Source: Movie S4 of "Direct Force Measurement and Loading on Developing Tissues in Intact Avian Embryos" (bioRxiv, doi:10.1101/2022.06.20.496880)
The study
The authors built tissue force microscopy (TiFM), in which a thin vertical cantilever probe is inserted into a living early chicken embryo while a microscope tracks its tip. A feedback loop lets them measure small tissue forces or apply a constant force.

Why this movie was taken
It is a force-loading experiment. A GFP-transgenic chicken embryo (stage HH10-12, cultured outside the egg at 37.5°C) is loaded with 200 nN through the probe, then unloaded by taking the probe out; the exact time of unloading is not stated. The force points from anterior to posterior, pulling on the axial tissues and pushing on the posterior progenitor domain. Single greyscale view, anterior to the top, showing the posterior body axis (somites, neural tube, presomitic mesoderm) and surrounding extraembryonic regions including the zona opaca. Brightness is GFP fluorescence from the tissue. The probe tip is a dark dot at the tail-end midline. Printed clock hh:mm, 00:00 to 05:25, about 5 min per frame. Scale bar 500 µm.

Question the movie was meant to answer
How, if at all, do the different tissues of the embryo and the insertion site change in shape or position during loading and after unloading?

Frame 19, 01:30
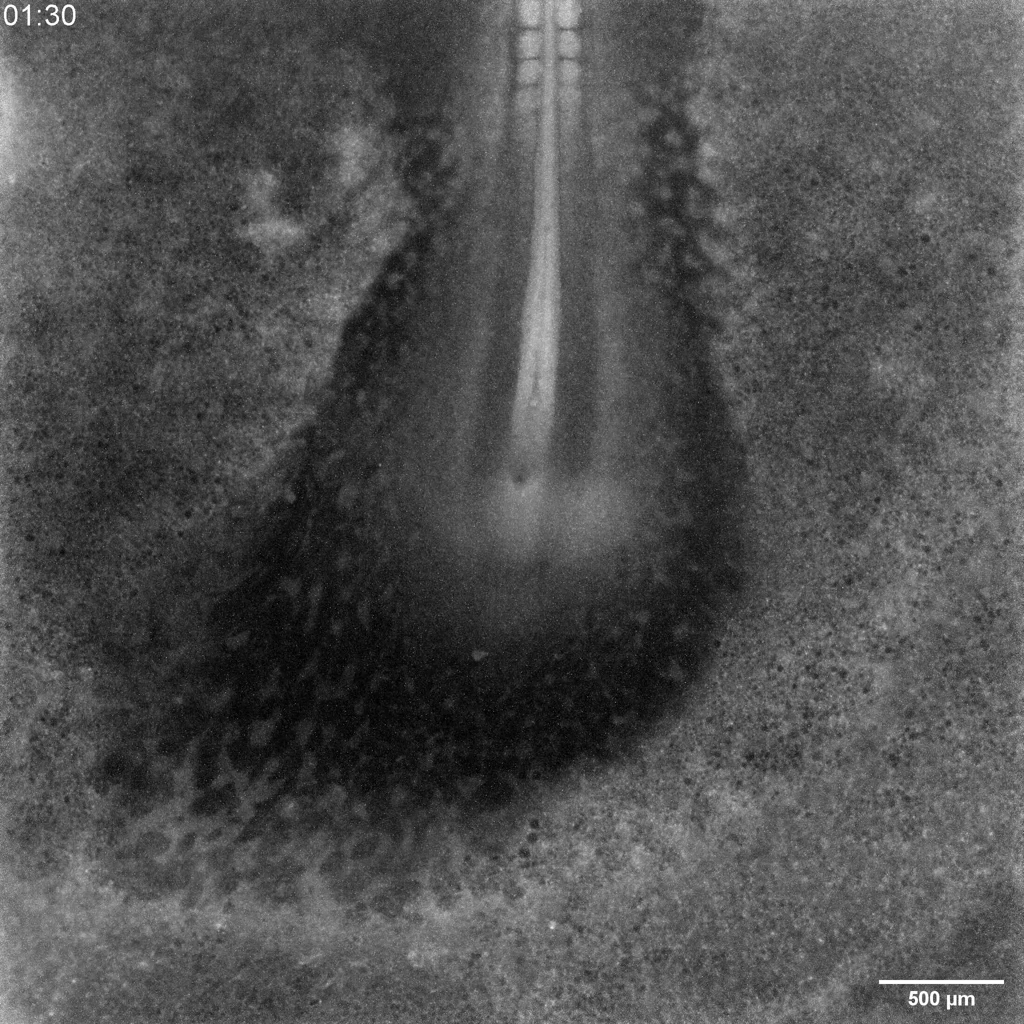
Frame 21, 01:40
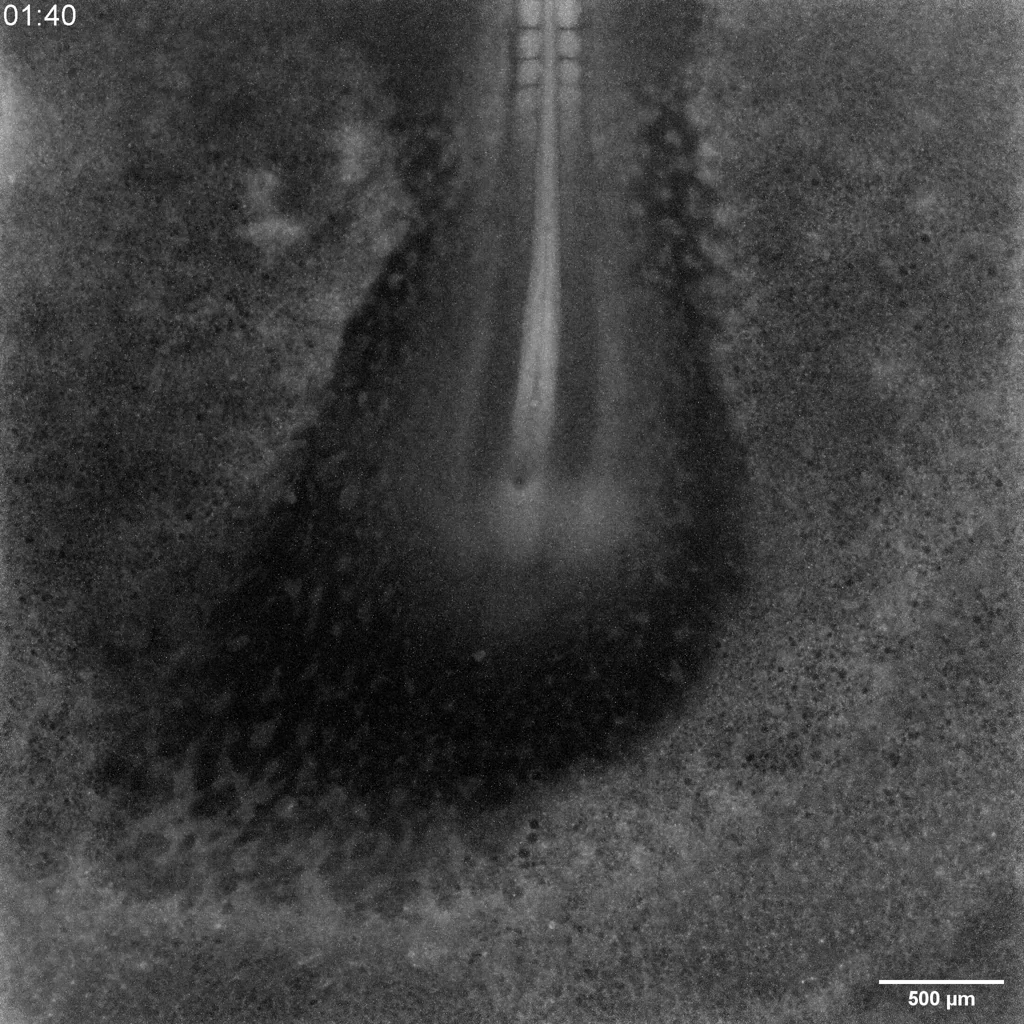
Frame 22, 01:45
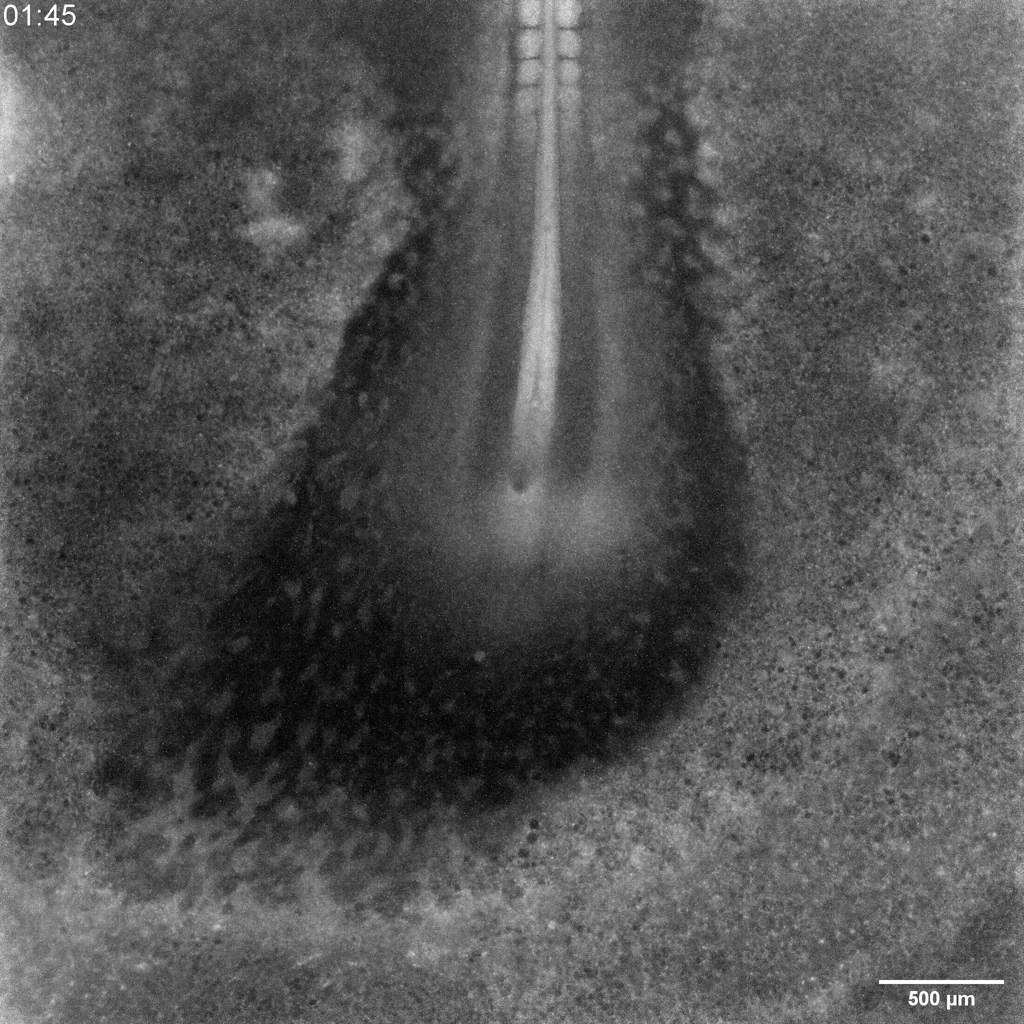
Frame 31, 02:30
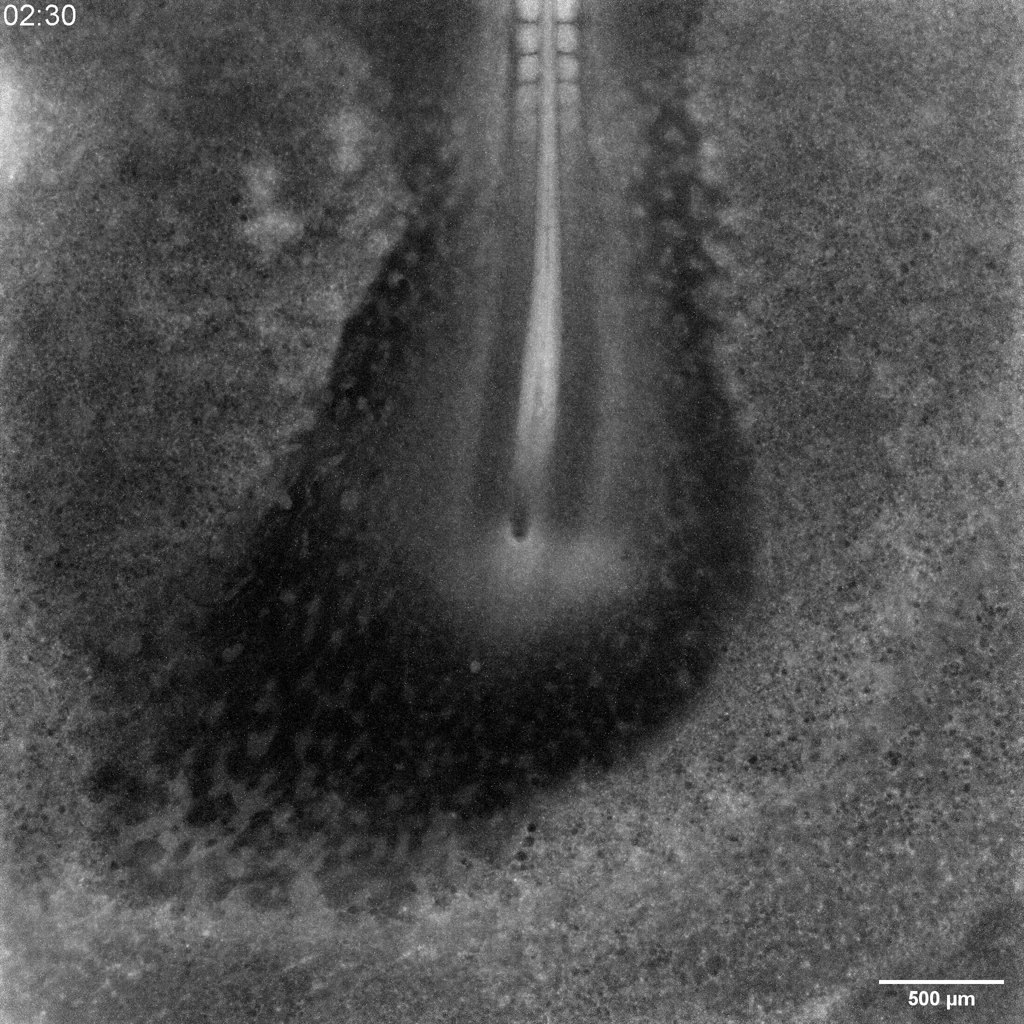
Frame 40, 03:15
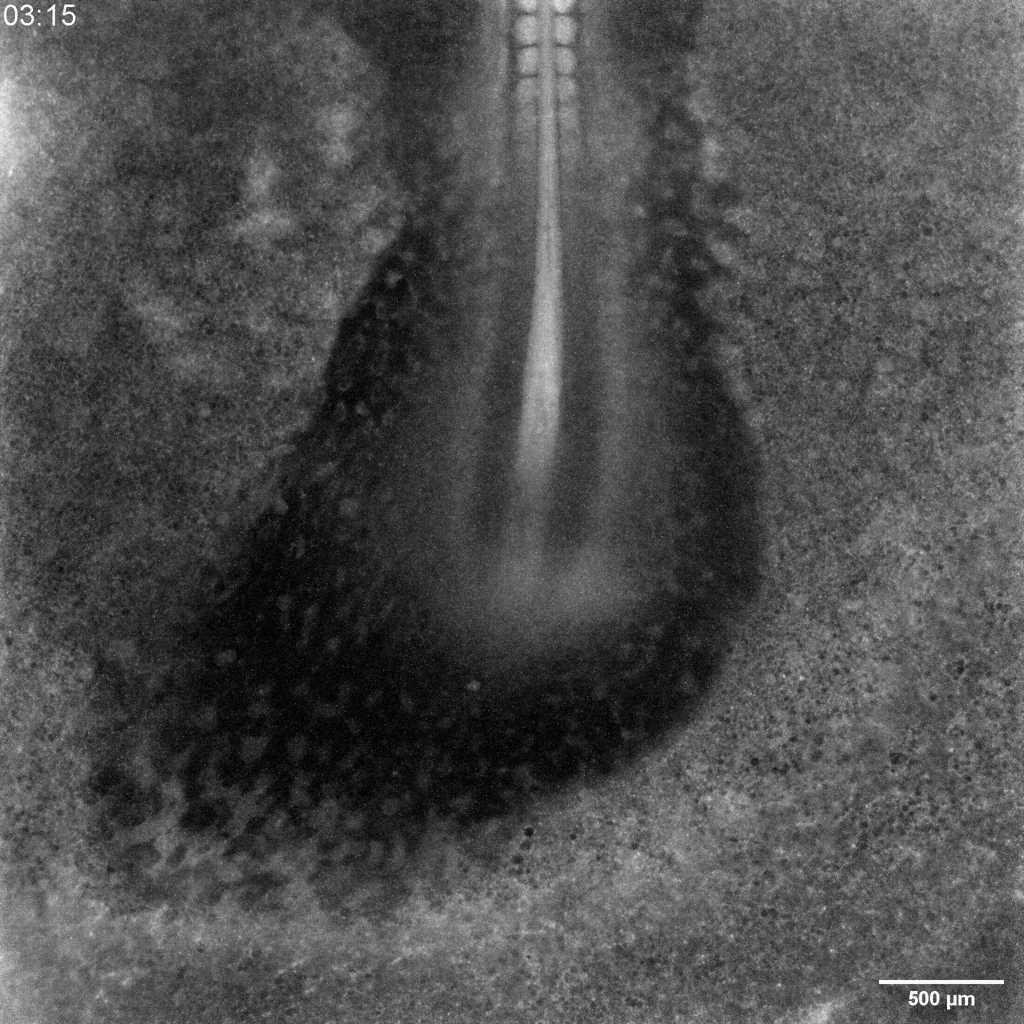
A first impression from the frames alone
Stick-slip yielding under a nominally constant 200 nN: steps, a stall, then a runaway advance. Seen in frames and measured in the notes: creep of about 2 µm/min gives way after 01:45 to a step of roughly 70 µm, a near-stall of about 25 min, then a fast advance through 02:30-02:40 that far exceeds elongation. A simple viscoelastic body under constant force should creep smoothly. Inference: cell contacts or matrix fail in discrete events, the tissue briefly recovers resistance during the stall (crowding of cells behind the probe, or active reinforcement), and then fails again. The stall is the unexplained part. Feedback corrections, or the tip slipping between tissue layers, could give the same trace.

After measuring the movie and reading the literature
Probe's jump, stall and surge track its holder
In one chick embryo the pulling probe really does creep, jump, stop for about 25 minutes and then surge, but a bright patch that is probably light from the probe's own holder stops and moves with it, so how the instrument was driven may explain the pattern better than tissue breaking and recovering, and without the force record this cannot be proved.

First, what is missing: no holder or force record is published, so the decisive test cannot be run. This is also one embryo with one jump, one stall and one surge.

A sharp probe pulls the tail end of a chick embryo backwards under a nominally constant 200 nN. The first reader saw stepwise motion and proposed that cell contacts fail, recover, then fail again.

The motion is real. The tip creeps at 1.8 µm/min, jumps 72 µm in 10 min, stays within about 0.5 µm for 20 min, then advances 282 µm in 20 min. Distant landmarks stay steady.

The proposed cause is not supported. A bright patch beside the tip copies its steps in 4 of 4 bands (r = 0.97) and freezes during the stall. It looks like tissue, but in 5 of 5 intervals from 02:20 to 02:45 the texture within and around it moved far less than the patch, or failed to follow its retreat. In Movie S3 the matching patch ends in a straight line across axis and extraembryonic tissue, found in 10 of 10 column bins in the cleanest of five time windows and not in the control embryo. I infer that the patch is light from the chip or holder. On that reading the holder itself stopped, moved and withdrew at these times, and at 02:40 it led the tip by 37-61 µm in 4 of 4 bands.

Several measurements go against a purely instrumental account. A correct force clamp also moves its holder with the tip. The tip-patch offset is constant within a few micrometres from 00:15 to 02:35, as a clamp would give. The lead is a single frame. A 200 nN load bends such probes only 1-20 µm, so neither constant nor changing force is shown. I therefore put the actuator reading at about 60%, true yielding at about 22% and slipping or ploughing at about 15%. The tip did outrun the tissue: it moved 70 px while neural tube just ahead of it moved 18-19 px.

Movie S3, the only other loading movie, shows smooth creep and a lasting stall, with no jump or restart (0 of 1).

The paper does not report the steps; Fig. 3A gives 00:00, 02:40 and 02:50 only. Its elongation line ends near the lower margin of the patch, so elongation in this example may be overstated if the patch is the holder. How the plotted averages were made is not stated.

The nearest paper opened, PMC11466625, already reports recoil with retained length after a posterior pull. What is left is an unexplained trace from one embryo, which should not be used as evidence for stick-slip tissue yielding until the log for 01:45-02:45 is seen.

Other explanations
(a) Real yielding under a correct 200 nN clamp, holder following (about 22%). For: constant tip-patch offset in frames 4-32; nearby tissue shift accelerates with the tip (1-2, 2-4, 3-6, 7-16 px per frame, the last weak); the dark mark lengthens. Against: pinning within 0.5 µm with abrupt stop and start, the frame-33 lead, no repeat in S3 (0 of 1). No image shows cell contacts or matrix failing.

(b) Tip slipping or ploughing through tissue as the main cause (about 15%). For: from frame 29 to 33 the tip moved 70 px but neural tube near y 400-430 about 18-19 px and tissue behind the patch 7-15 px; in frames 33-34 the tip went back 20 px while nearby tissue moved 0-4 px and not backwards. Against: it does not by itself make the patch stop; a bent cantilever could also lengthen the mark. It can coexist with the main reading.

(c) Active reinforcement or crowding during the stall (about 3%). No specific evidence; nearby tissue is also still, as around a fixed post.

(d) Stage drift: excluded by far landmarks.

(e) The patch is tailbud tissue that recoiled about 130 µm: opposed by texture (0-4 px, none backwards, in frames 33-34). Tissue did recoil 1-6 px (4-24 µm) in frames 34-35, after the patch had already retreated.

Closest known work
Nearest: PMC11466625 (passages read), same method and stage. A 1-2 min posterior pull gives elastic recoil with about 100-200 µm retained, grading from stiff/elastic anterior to soft/plastic posterior. Same: posterior pull, retained length. Differs: brief, displacement-controlled; no stepwise motion or stall under constant force in the passages read. What is left as new here: only the unpublished trace of one embryo, and the warning that the bright patch may be the holder.

PMC10259510 (passages read): published version of the source; same claims, no loading trace in the passages read.

PMC3212891 (passages read): HH10 chick, 100-430 nN along AP, reversible without creep over seconds; says plastic deformation could occur over minutes to hours.

PMC12448309 (keyword search only): forces on chick endoderm; nothing returned on creep, slip or yield.

Search results only, not opened: PMC9812792, PMC12633790.

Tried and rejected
- First took the patch for tailbud tissue and its retreat for elastic recoil; dropped after checks.
- Raw texture tracking at y 460-600 locked to zero shift in frames 32-33 (fixed camera pattern; correlation 0.32 between disjoint frame sets). Repeated with the pattern subtracted; the y 580 match there is weak (0.23 against 0.20), and left-side values for 32-33 are unreliable.
- In a check the 'tip-edge' row, edge correlations and orange curve are invalid (a contrast value was averaged in). Not used.
- The S3 straight-edge test was clean in only 1 of 5 time windows (100-120). In frames 0-8, 150-190 and 240-290, 9 of 10 bins cluster within about 25 px with one outlier; in 76-84 only 5 of 10 cluster. The S3 edge tracker is noisy, so no S3 deflection is quoted.
- Patch stability after retraction is not proof by itself: nearby texture also barely moved in frames 35-60.
- Automatic tip detection failed after frame 33; later values come from seeded edge fits.
- My first submission put the actuator reading at 75%; lowered to 60% because the offset is constant in frames 4-32.

